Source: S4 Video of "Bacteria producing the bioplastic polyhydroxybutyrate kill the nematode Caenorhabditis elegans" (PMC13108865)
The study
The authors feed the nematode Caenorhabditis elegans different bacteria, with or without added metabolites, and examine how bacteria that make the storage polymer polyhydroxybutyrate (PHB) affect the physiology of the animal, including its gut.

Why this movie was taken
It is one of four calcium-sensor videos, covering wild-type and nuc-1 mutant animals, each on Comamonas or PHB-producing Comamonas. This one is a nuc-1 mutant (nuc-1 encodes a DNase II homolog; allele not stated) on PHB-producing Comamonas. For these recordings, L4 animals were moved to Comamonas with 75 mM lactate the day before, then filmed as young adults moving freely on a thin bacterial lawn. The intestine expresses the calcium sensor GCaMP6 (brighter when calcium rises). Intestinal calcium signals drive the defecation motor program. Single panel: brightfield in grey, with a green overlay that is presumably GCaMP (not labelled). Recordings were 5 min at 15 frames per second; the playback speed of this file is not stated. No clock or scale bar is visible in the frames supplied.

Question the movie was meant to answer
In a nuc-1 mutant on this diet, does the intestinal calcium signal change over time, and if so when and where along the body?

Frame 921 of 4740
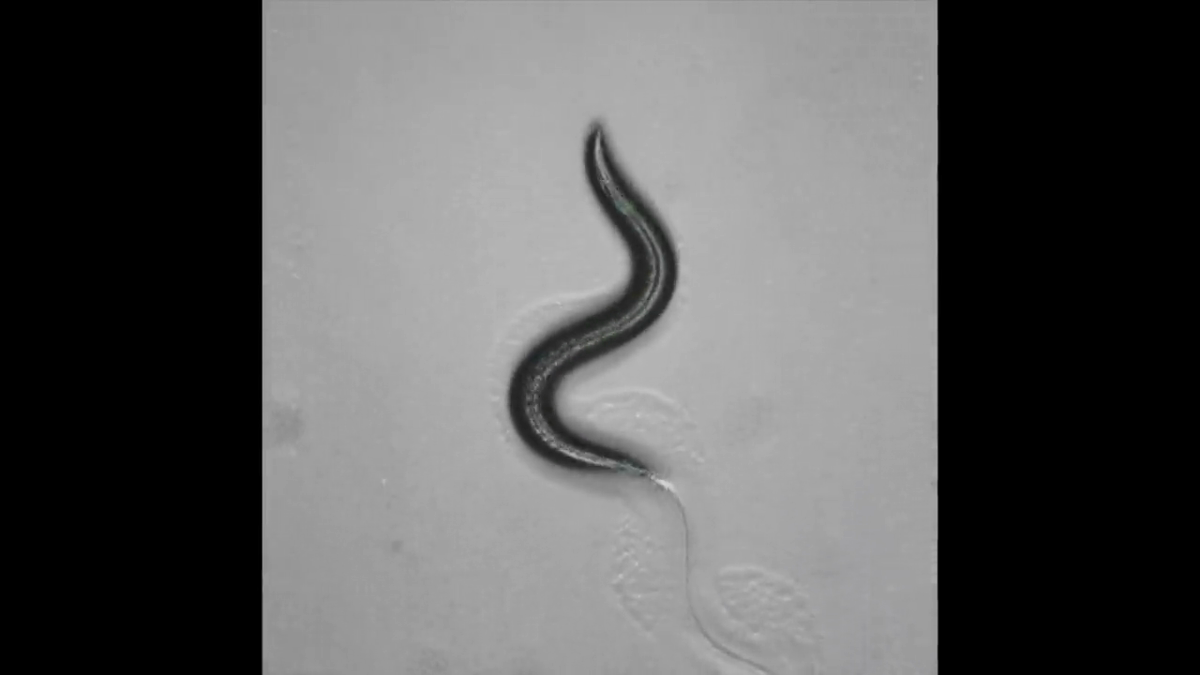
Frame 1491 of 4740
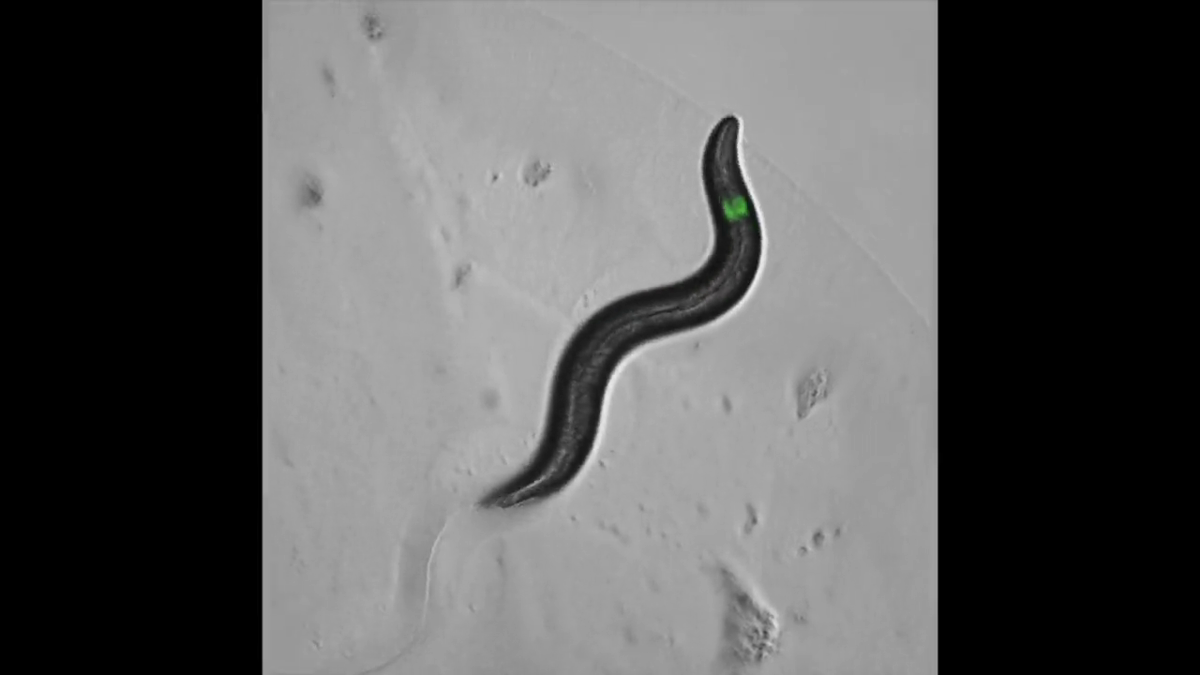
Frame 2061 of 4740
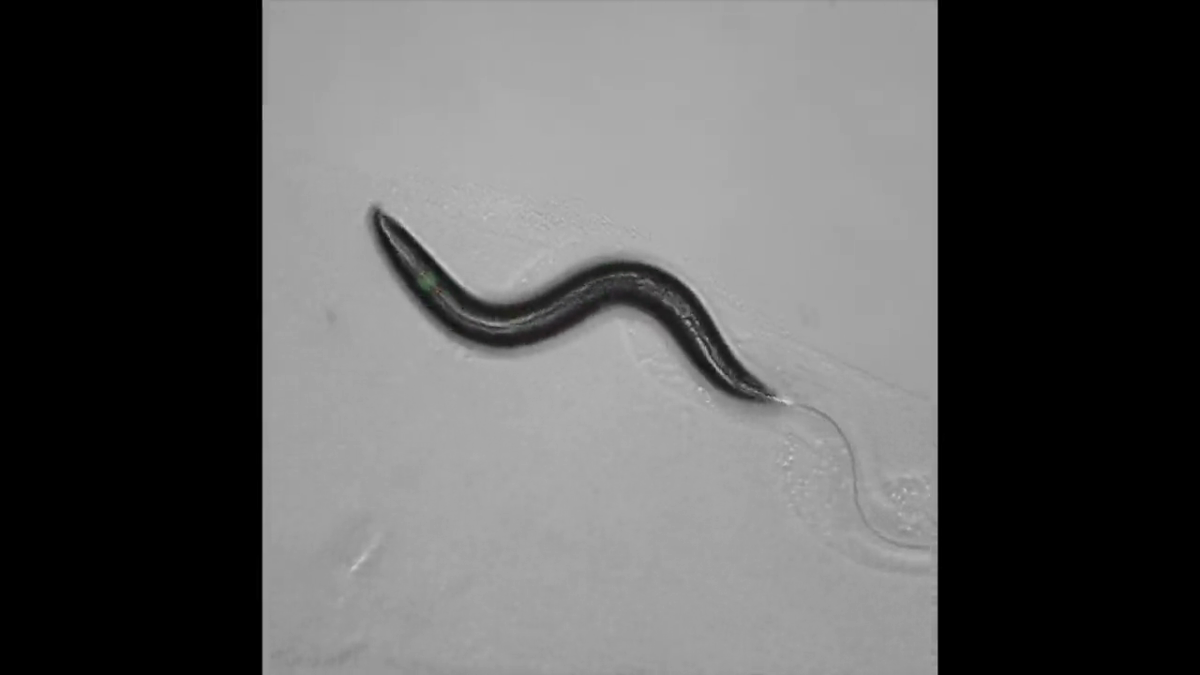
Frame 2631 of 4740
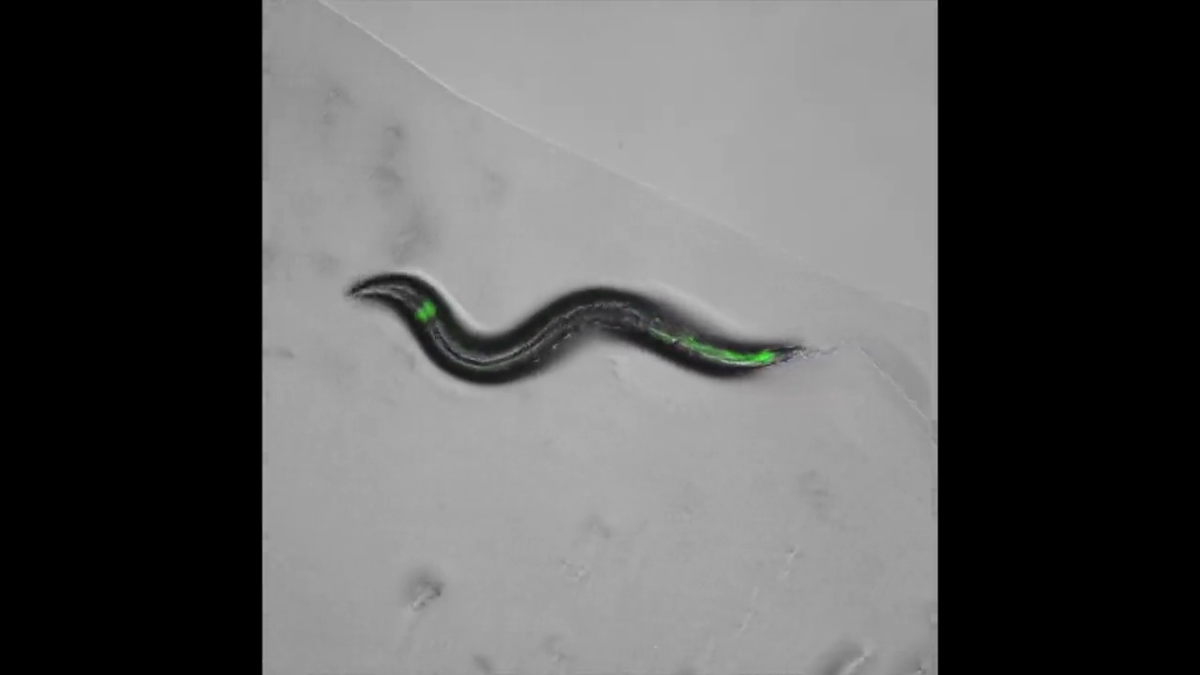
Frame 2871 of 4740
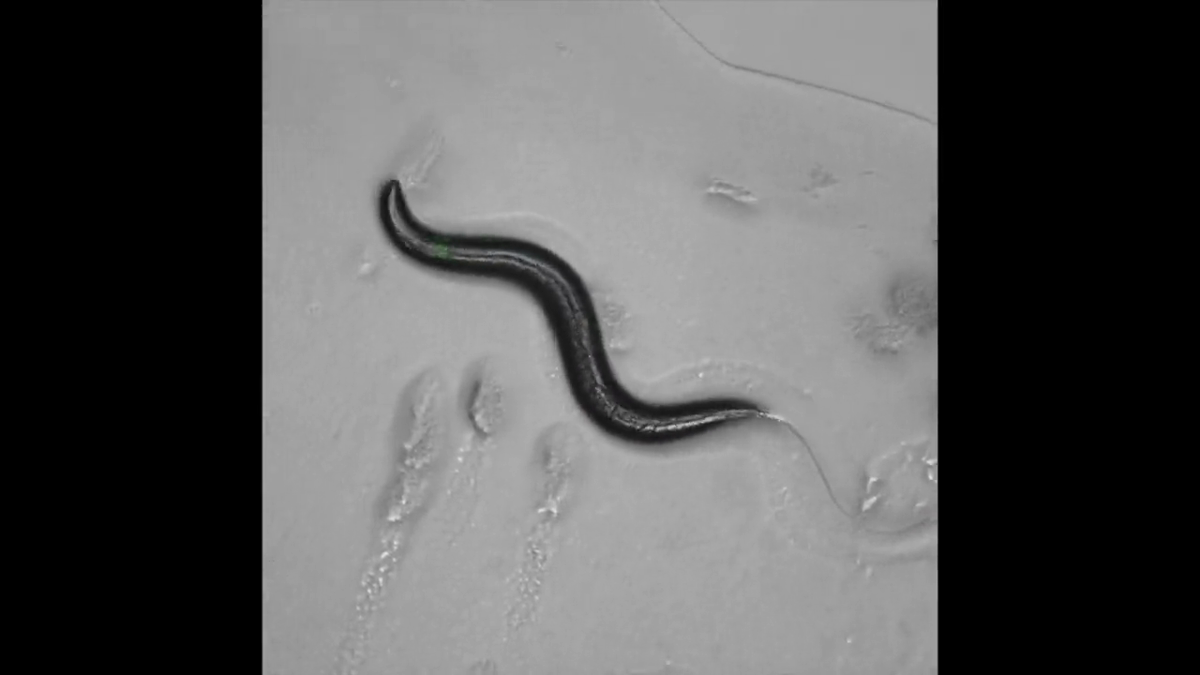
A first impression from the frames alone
Both ends of the gut spike together across a middle that stays dark, with the posterior signal stopping at nearly the same place each time. Seen: at the spikes sampled on the sheets (frames 754, 1652, 2550, 3576, 4474) GCaMP lights the first ring and the posterior gut. The posterior signal ends at a similar body position each time, and the cells between show no clear rise. Established: the normal calcium wave runs from the posterior cells through gap junctions along the gut. My notes record middle-gut signal in the study's other three recordings. Inference: a fixed stopping point in varied postures suggests a lasting difference between cells, such as failed propagation at one cell boundary, weak sensor expression or local light absorption, rather than random fading. Co-firing ends would then need coupling below detection or a diffusible or neural signal. One animal cannot link this to nuc-1 or PHB.

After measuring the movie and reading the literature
"Dark" mid-gut is a display cut-off
In this video the two ends of one worm's gut appear to flash while the middle stays dark, but the paper's own plot of what appears to be the same recording shows the middle rising faintly at all five flashes, too dimly for the coloured overlay to display.

What could not be tested comes first: there were no raw fluorescence or red reference images, and values from the paper's kymographs are read by eye. Why this worm's mid-gut is dim therefore remains open.

The worm's gut fires a calcium wave about once a minute to drive defecation, normally running cell to cell along the intestine (established). In S4 Video only the ends seem to light. That appearance is real in the file, in 5 of 5 spikes of this one animal: the ring of cells behind the pharynx and the posterior 36% turn green, the posterior edge sits at 63.6 ± 1.1% of body length, and the middle shows no measurable green. The same measure finds mid-gut signal at every full spike of the other three movies, though S2 has a partial gap and all three have a mid-body minimum.

The inference that mid-gut cells fail to fire is contradicted by the paper's data. S4B Fig contains what appears to be this recording: its five spikes match the movie's to within 0.5% of recording length, and the column is fixed as nuc-1 plus lactate by a neighbouring row identical to Fig 6C. There a faint streak joins the ends at 5 of 5 spikes, about 5-9 units against a resting 3-4.

The movie hides it because the overlay has a floor. After 4 of 5 spikes the first ring fades to 5 grey levels or below, yet in the kymograph it stays near 12-15 units. A middle peaking at 5-9 would not be drawn. S1 and S3 overlays also lose the ring between spikes while Fig 6C shows it.

Some measurements cut the other way. The overlay's edge is sharp, within 2-3% of body length, so a floor on a smooth gradient is not enough. The streak is weakest just ahead of that edge, and the middle's relative rise looks smaller than the posterior's. But resting fluorescence steps down near the same place, so part of the difference exists without a spike; sensor amount, thickness, focus or overlying tissue are candidates (inference). A smaller calcium rise there is not excluded. Similar animals appear among untreated nuc-1 worms, so nothing ties this to PHB. 'Co-firing ends' is also loose: the ring is already bright before each spike.

The text does not mention the dim middle or overlay scaling. The practical message is modest: for this movie, judge propagation from the kymograph, not the overlay.

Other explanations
1. Failed propagation at one boundary with hidden, diffusible or neural coupling of the ends: about 3%. For: sharp fixed edge; streak weakest just ahead of it. Against: streak present across the middle at 5 of 5 spikes.
2. Wave transmitted but with a truly smaller relative calcium rise mid-gut: about 20% as a contributor, compatible with the main explanation. For: by eye the middle roughly doubles while the posterior goes from about 8 to 40 or more AU. Against: colour reading, haze and background make the ratios unreliable. Untested.
3. Blurred light from the bright ends producing the streak: about 5%. For: low-NA 4x lens; streak weakest in the middle, as blur from two ends would give. Against: the ring is already bright before each spike without a comparable streak. Not excluded for the dimmest stretch.
4. A nuc-1 or PHB effect: about 2%; cannot be tested with one animal per condition in the movies. Against: S2 (PHB) and S3 (nuc-1) show mid-gut signal; untreated nuc-1 animals show faint middles.

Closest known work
Nearest: PMC13108865 (source, opened): plots what appears to be the same recording with the mid-gut rise; does not discuss the dim middle or the overlay floor. What is left as new is only that the movie misleads here.
PMC11774402 (text passages opened): same transgene zfIs178 and similar kymographs; wild-type waves run posterior to anterior. Different diet and question; figures not seen.
PMC3720247 (passages opened): inx-16 mutants block a death-related intestinal calcium wave, and it cites Peters 2007 for INX-16 in defecation waves. That is real failed spread, unlike S4.
PMC9374441 (passages opened): posterior-to-anterior waves; premature termination before the anterior disrupts aBoc and expulsion (citing Teramoto and Iwasaki 2006).
PMC2409367 and PMC9120479, passages opened: background; nothing on a dark middle in what I read.
PMC12621888, PMC13675006 (not opened; abstracts): int1 is a distinct compartment.

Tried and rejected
- Spike-triggered averaging of overlay pixels for a hidden mid-gut rise: none. It cannot refute a rise, because the overlay also loses the first ring after 4 of 5 spikes.
- Background offset and brightness drift: rejected.
- A floor as the whole explanation of the edge: rejected, since the edge is sharp and coincides with a resting step.
- Faint moving diagonal stripes: not spike-locked; probably colour or compression residue (inference).
- Link to nuc-1 with PHB: not supported.
- Order of firing of the two ends: not resolvable with 0.53 s sampling.
- Correction to my first version: I had written that saturated pixels were mostly not posterior, which I had not measured, and placed all the other movies' minima at 50-65%; the measured positions are now given.

